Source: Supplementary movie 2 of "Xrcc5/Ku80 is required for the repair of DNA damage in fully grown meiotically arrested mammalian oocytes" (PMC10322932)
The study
The authors delete Xrcc5, which encodes the DNA end-joining protein Ku80, in mouse oocytes (Gdf9-Cre, floxed exon 4). They expose fully grown, meiotically arrested (germinal vesicle, GV, stage) oocytes to 0-100 µg/ml etoposide, a drug that causes DNA double-strand breaks, and compare knockout with wild-type oocytes.

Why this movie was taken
It is the no-etoposide control for the knockout genotype; a matching movie shows untreated wild-type oocytes. Oocytes from Xrcc5 conditional-knockout females were held in arrest with IBMX for 3 h without etoposide, then released from IBMX and filmed maturing in vitro. The view is a single greyscale bright-field panel with ten oocytes in the first frame; no colour marker is visible. The text gives 5-min imaging intervals. No clock or scale bar is visible in the supplied frames, and the total duration is not stated for this movie; the file contains many repeated frames.

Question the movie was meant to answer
What happens, and when, to the appearance of untreated oocytes lacking Xrcc5 after release from meiotic arrest?

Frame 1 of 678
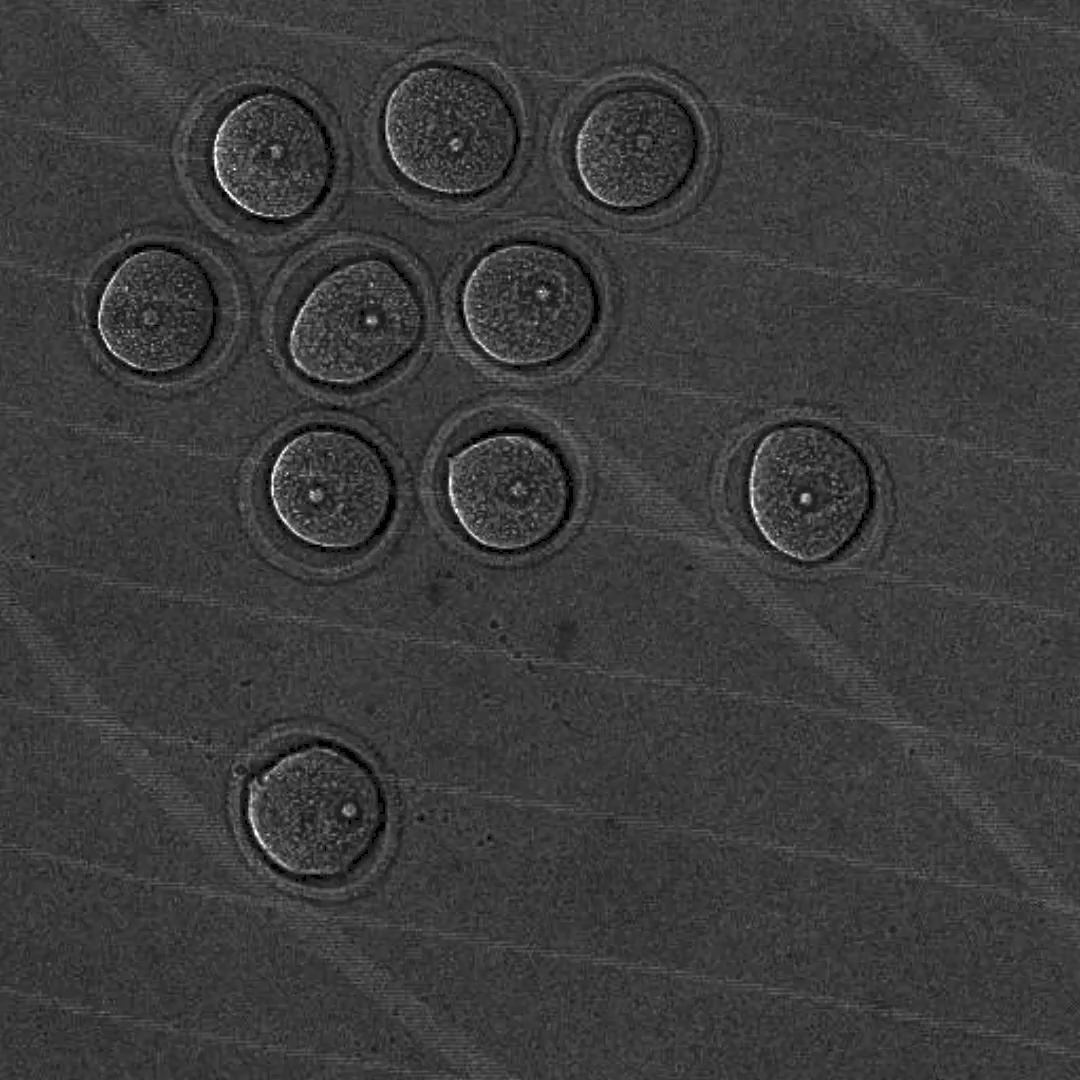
These are ten fully grown mouse oocytes, each enclosed by its glycoprotein shell, the zona pellucida, and each holding a large prophase I nucleus, the germinal vesicle (GV). In mouse oocytes generally, high cAMP keeps PKA active and CDK1 restrained; IBMX sustains this arrest by blocking cAMP breakdown. Washing it out lets cAMP fall and CDK1–cyclin B1 activate, so the GV breaks down, a spindle forms and moves to the cortex, and homologous chromosomes separate as a small first polar body is expelled.

These oocytes lack Ku80, which normally pairs with Ku70 to capture broken DNA ends for non-homologous end joining. Because no etoposide was added, the movie tests whether losing Ku80 alone, with only whatever spontaneous breaks exist, alters resumption or polar body extrusion.

The oocytes still appear arrested or only just released: a compact round nucleolus is discernible in all ten, within a smoother nuclear zone in several, indicating that GV breakdown has not occurred. No polar body is evident. The cytoplasm is evenly granular and the cells look intact. A few have flattened or pointed cortices beneath a rounded zona, probably from handling or earlier follicle-cell contacts; that alone is not evidence of a Ku80 defect.

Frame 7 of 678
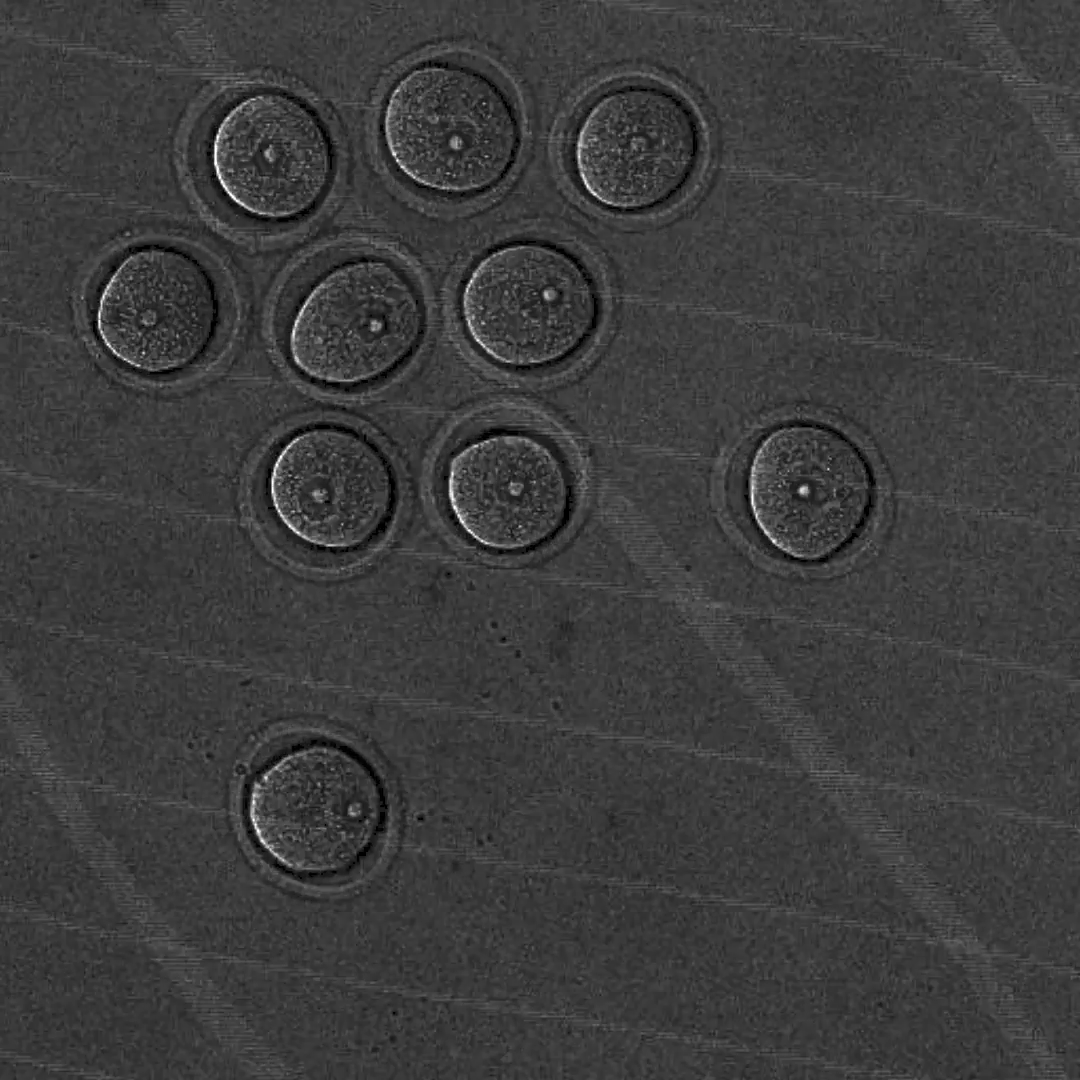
All ten oocytes are still in prophase I. Each keeps a discrete nucleolus, and a smoother nuclear zone still surrounds it in several cells, so germinal vesicle breakdown has not happened. The nucleolus normally disperses as CDK1 activity rises and the nuclear envelope comes apart. IBMX washout may already be letting cAMP fall and CDK1 build up, but bright-field cannot show that. A lag before breakdown is normal in mouse oocytes, and only about ten minutes have passed at the stated imaging interval, so it does not indicate a Ku80 defect.

Nucleoli in several oocytes have shifted by a few micrometres at most, mainly early in the interval. The GV may be moving, as actin-driven cytoplasmic stirring does in other mouse oocytes, or the nucleolus may be moving inside it; a small focus change could contribute.

The pointed or flattened cortex has rounded slightly in two oocytes, which fits elastic recovery from handling, though a local release from the zona would look the same.

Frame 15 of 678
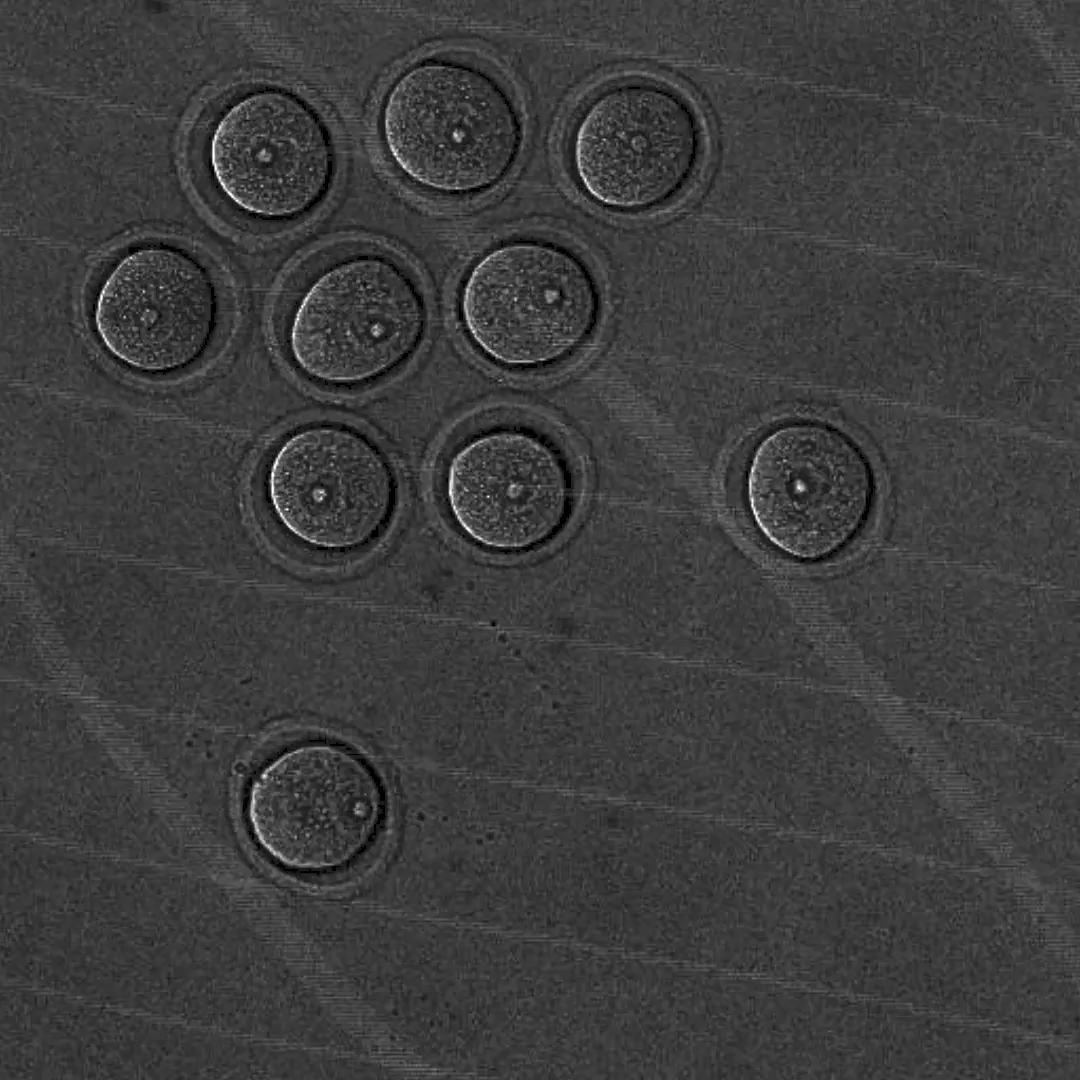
All ten Ku80-deficient oocytes remain in prophase I. Each retains a discrete nucleolus, and a smoother nuclear zone is still visible around it in several, so CDK1 activity has probably not yet crossed the threshold for germinal vesicle breakdown in any of them. Synchrony at this point tells us little about genotype.

The clearest change is cortical: the oocyte with the pointed shoulder loses its point and becomes rounder but keeps a flattened side, while its elongated neighbour stays misshapen. In other studies, prophase-arrested mouse oocytes have a stiff actomyosin cortex, and cortical tension drops later, in meiosis I (PMC7125192). Cortical tension, working against the viscous cytoplasm, probably pulls this cell toward round over about ten minutes, either after handling or as a local contact with the zona lets go.

Several nucleoli have shifted slightly and in different directions between cells, including one edging nearer the cortex. Stage drift alone would not do this, so intracellular movement is likely, although nuclear movement cannot be separated from nucleolar movement within the nucleus.

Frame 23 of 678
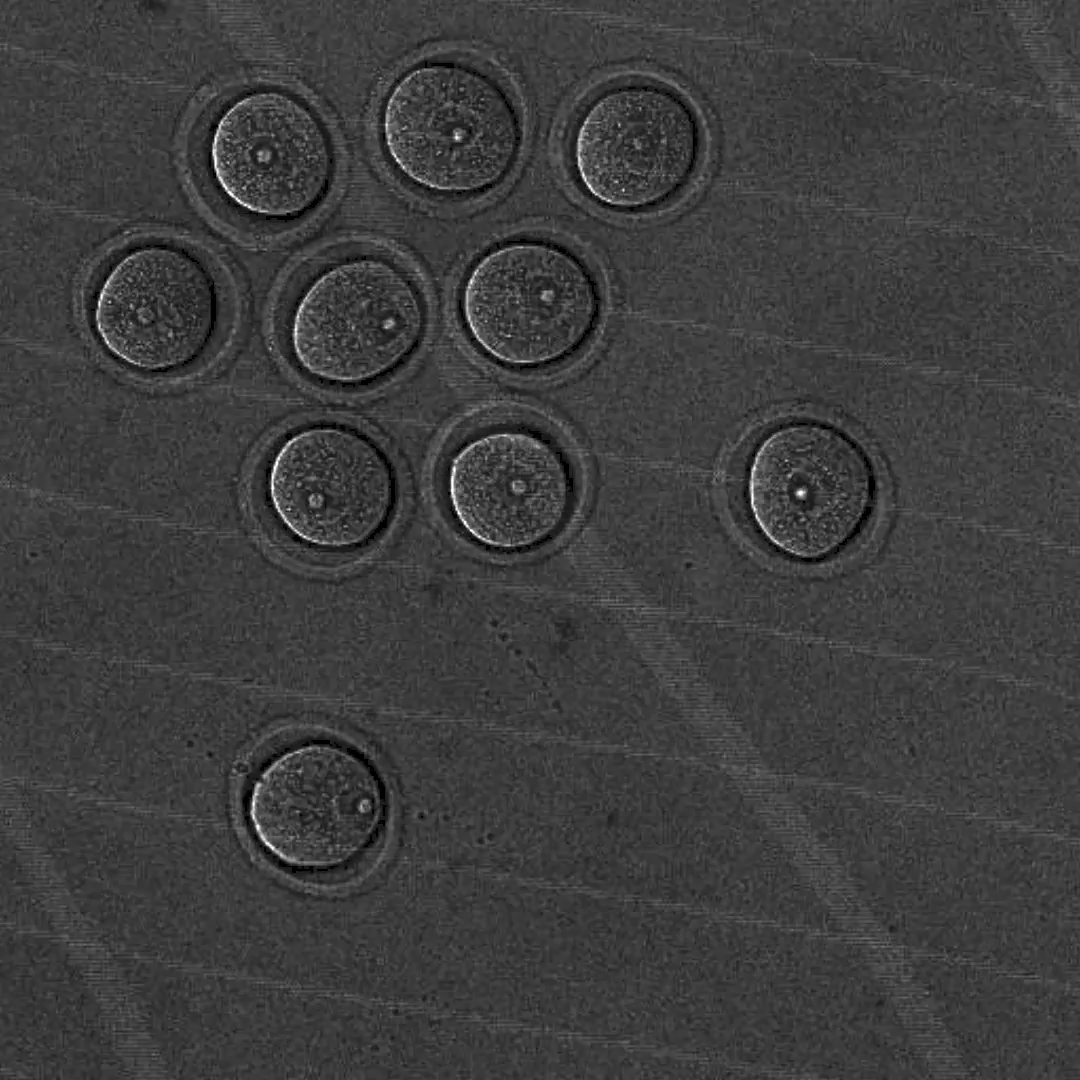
All ten Ku80-deficient oocytes still appear to be in prophase I, as each retains a nucleolus. In the upper corner oocyte the nucleolus has become hard to see. That could precede nuclear breakdown, but its contrast rises and falls over this interval, so the nucleolus is more likely moving through the focal plane than dissolving.

Contents are clearly moving in the elongated oocyte, whose nucleolus travels several micrometres toward the nearer cortex in successive steps while the cell outline barely shifts. Other nucleoli move less and in different directions, which weakens stage drift as an explanation. In other mouse oocytes, actin-positive vesicles stir the cytoplasm and a gradient in their activity moves and centres the nucleus (PMC7054987); something similar is probably happening here, though the nuclear boundary is too faint to tell which part moves.

Cortical rounding also continues: the pointed oocyte of the previous interval is now almost round, and the most isolated cell beside the group has a blunter pointed end, while the elongated oocyte remains misshapen.

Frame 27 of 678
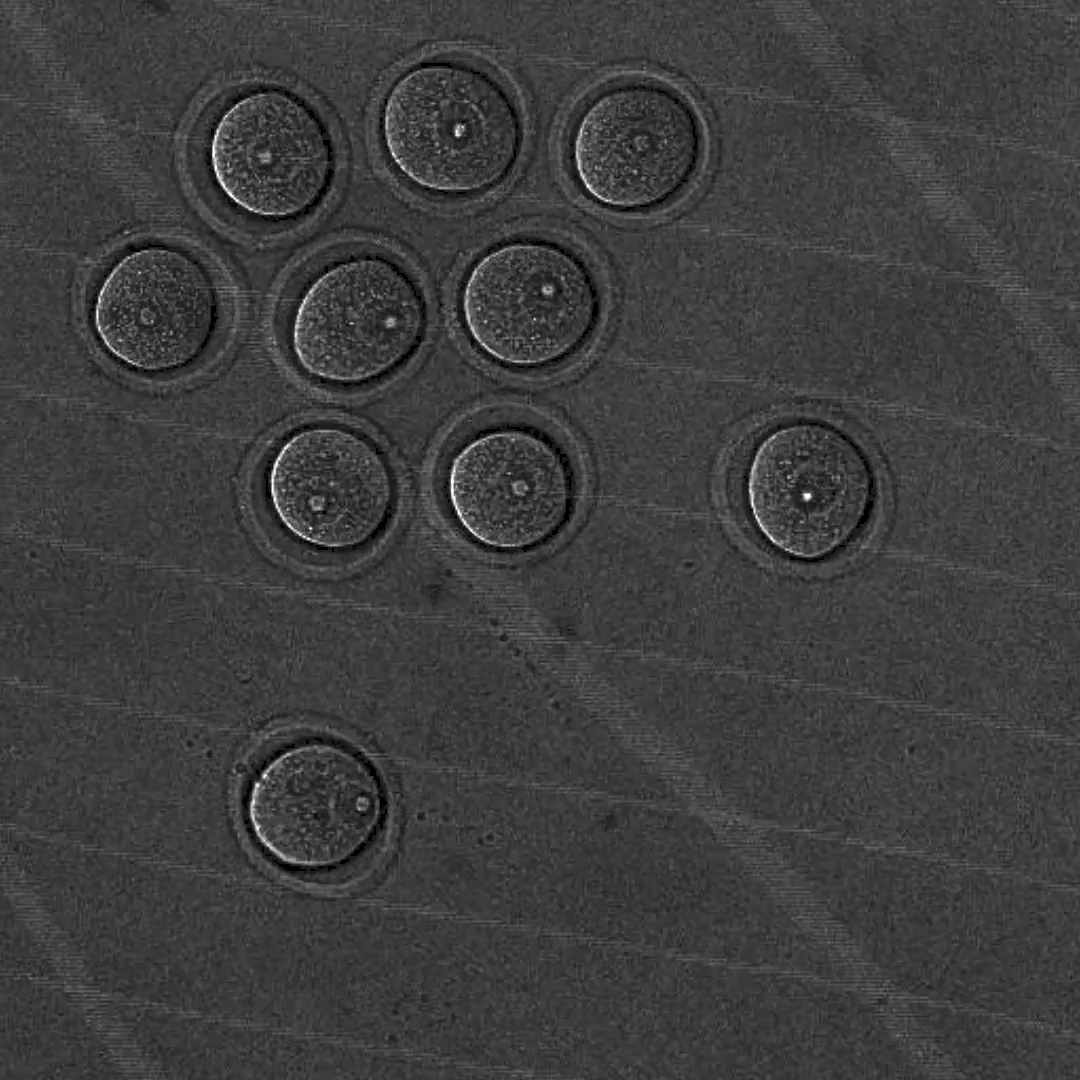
All ten Ku80-deficient oocytes are still in prophase I, each with a discernible nucleolus and none with a polar body. In the upper corner oocyte whose nucleolus had become hard to see, a round nucleolus is again recognisable. This supports the earlier reading that it was moving through focus rather than dissolving as the germinal vesicle broke down.

The nuclear contents are still being moved, by small amounts and differently in each cell. The nucleolus of the most isolated cell beside the group shifts a few micrometres within an almost stationary outline, while the elongated oocyte's nucleolus, which travelled most before, has nearly stopped near the cortex. Actin-driven agitation probably still acts on the GV, and the nearby cortex may now be limiting further travel in the elongated cell.

Cell shape hardly changes, and the elongated oocyte remains misshapen. This interval of about five minutes gives no sign that losing Ku80 alone damages the cells or delays their maturation.

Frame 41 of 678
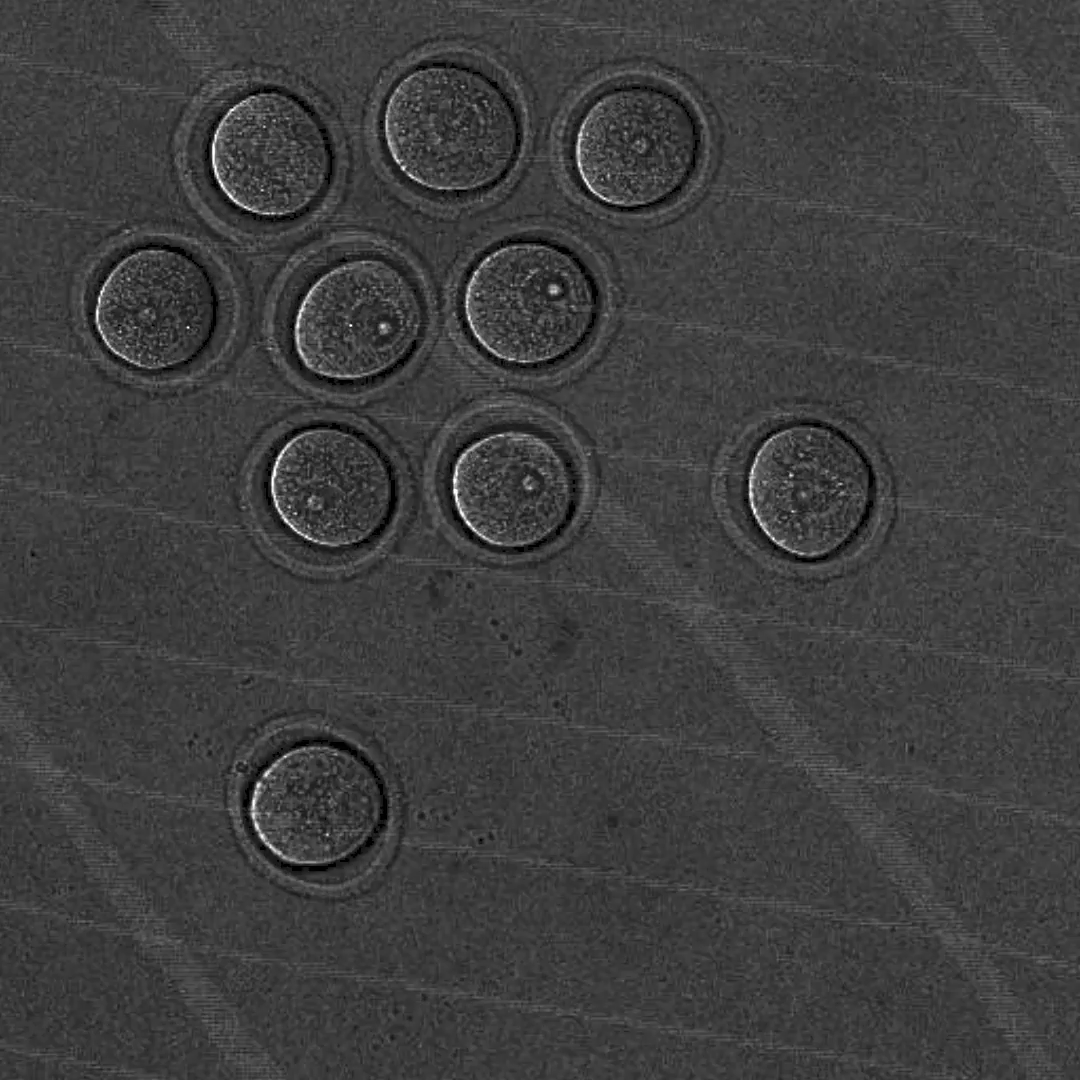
Germinal vesicle breakdown has probably begun, and the oocytes are not entering it together. In the oocyte at the outer corner of the group and in the solitary one farthest away, the nucleolus fades in steps and is no longer recognisable. In the large oocyte beside the first, and in the isolated one beside the group, it dims to a faint trace, so they may be following. Five others still have a clear nucleolus, with a smooth nuclear zone well defined in at least two, and a sixth keeps a faint one. This cell-by-cell loss argues against a general focus change, though a nucleolus can still leave focus in one cell.

CDK1 has probably crossed its threshold in the first cells. In other oocytes it phosphorylates lamins and nuclear pore proteins, opening the envelope as the nucleolus disassembles. Staggered entry is normal, so losing Ku80 apparently does not prevent resumption. No polar body is visible.

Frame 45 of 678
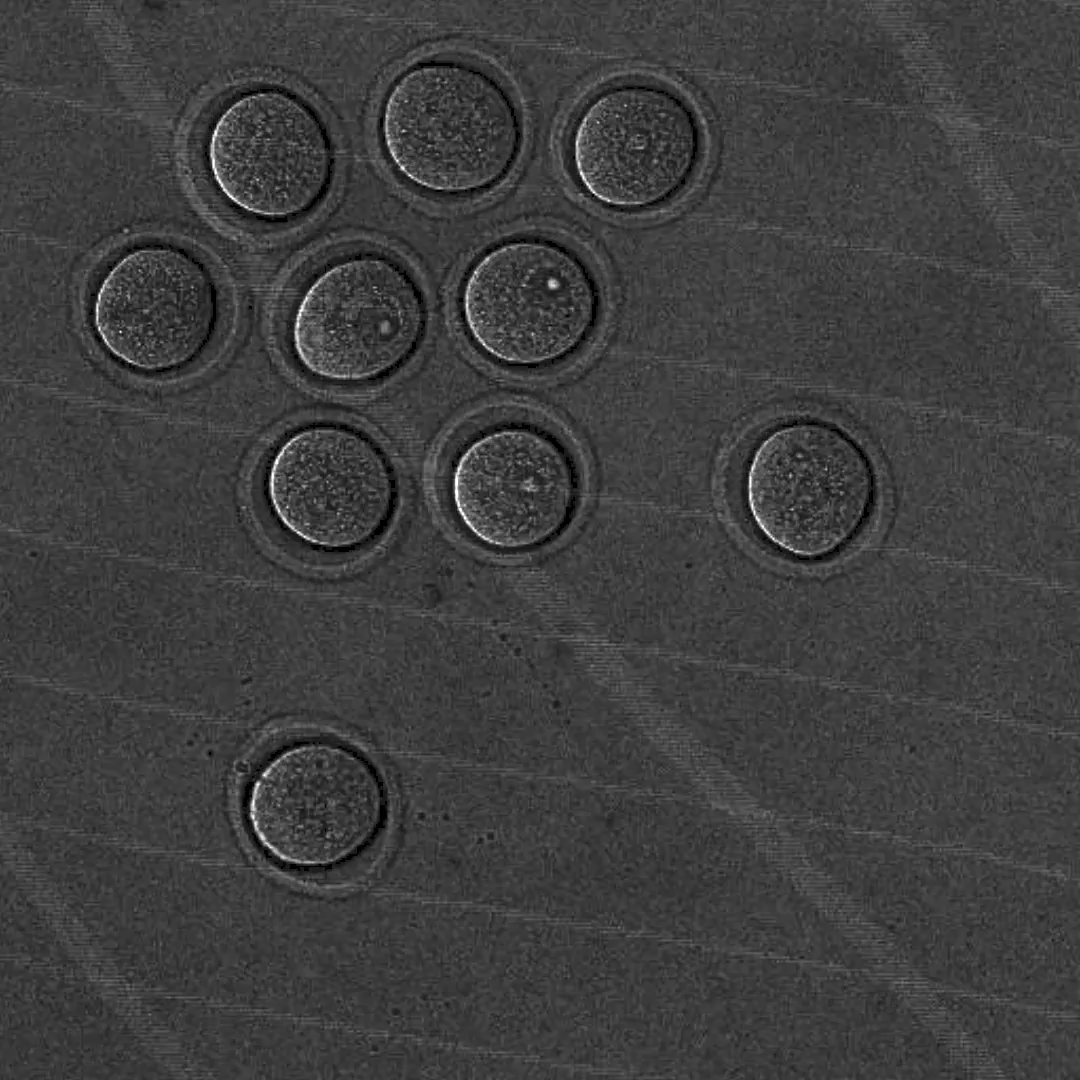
Germinal vesicle breakdown is probably spreading through the group. The nucleolus is no longer recognisable in six of the ten oocytes: the two that lost it earlier, the two with only a faint trace, the edge oocyte, and a lower oocyte in the group whose nucleolus was clear. The last loss is abrupt, but several cells change at the same step, so a small focus shift may exaggerate the synchrony.

The remaining four appear to be at different stages. The elongated oocyte still has a smooth nuclear zone around a dimmer nucleolus, so its GV is intact or only starting to open. Its neighbour keeps a bright, compact nucleolus lying closer to the cortex, and its nucleus is probably still intact, although the nuclear rim is hard to see here. In the oocyte below that one, the nucleolus has become ragged and its surrounding zone less clear, perhaps an early stage of disassembly. The upper corner oocyte still has a small, ring-like nucleolus.

Losing Ku80 alone therefore does not seem to block the CDK1-driven exit from prophase. No polar body is visible.

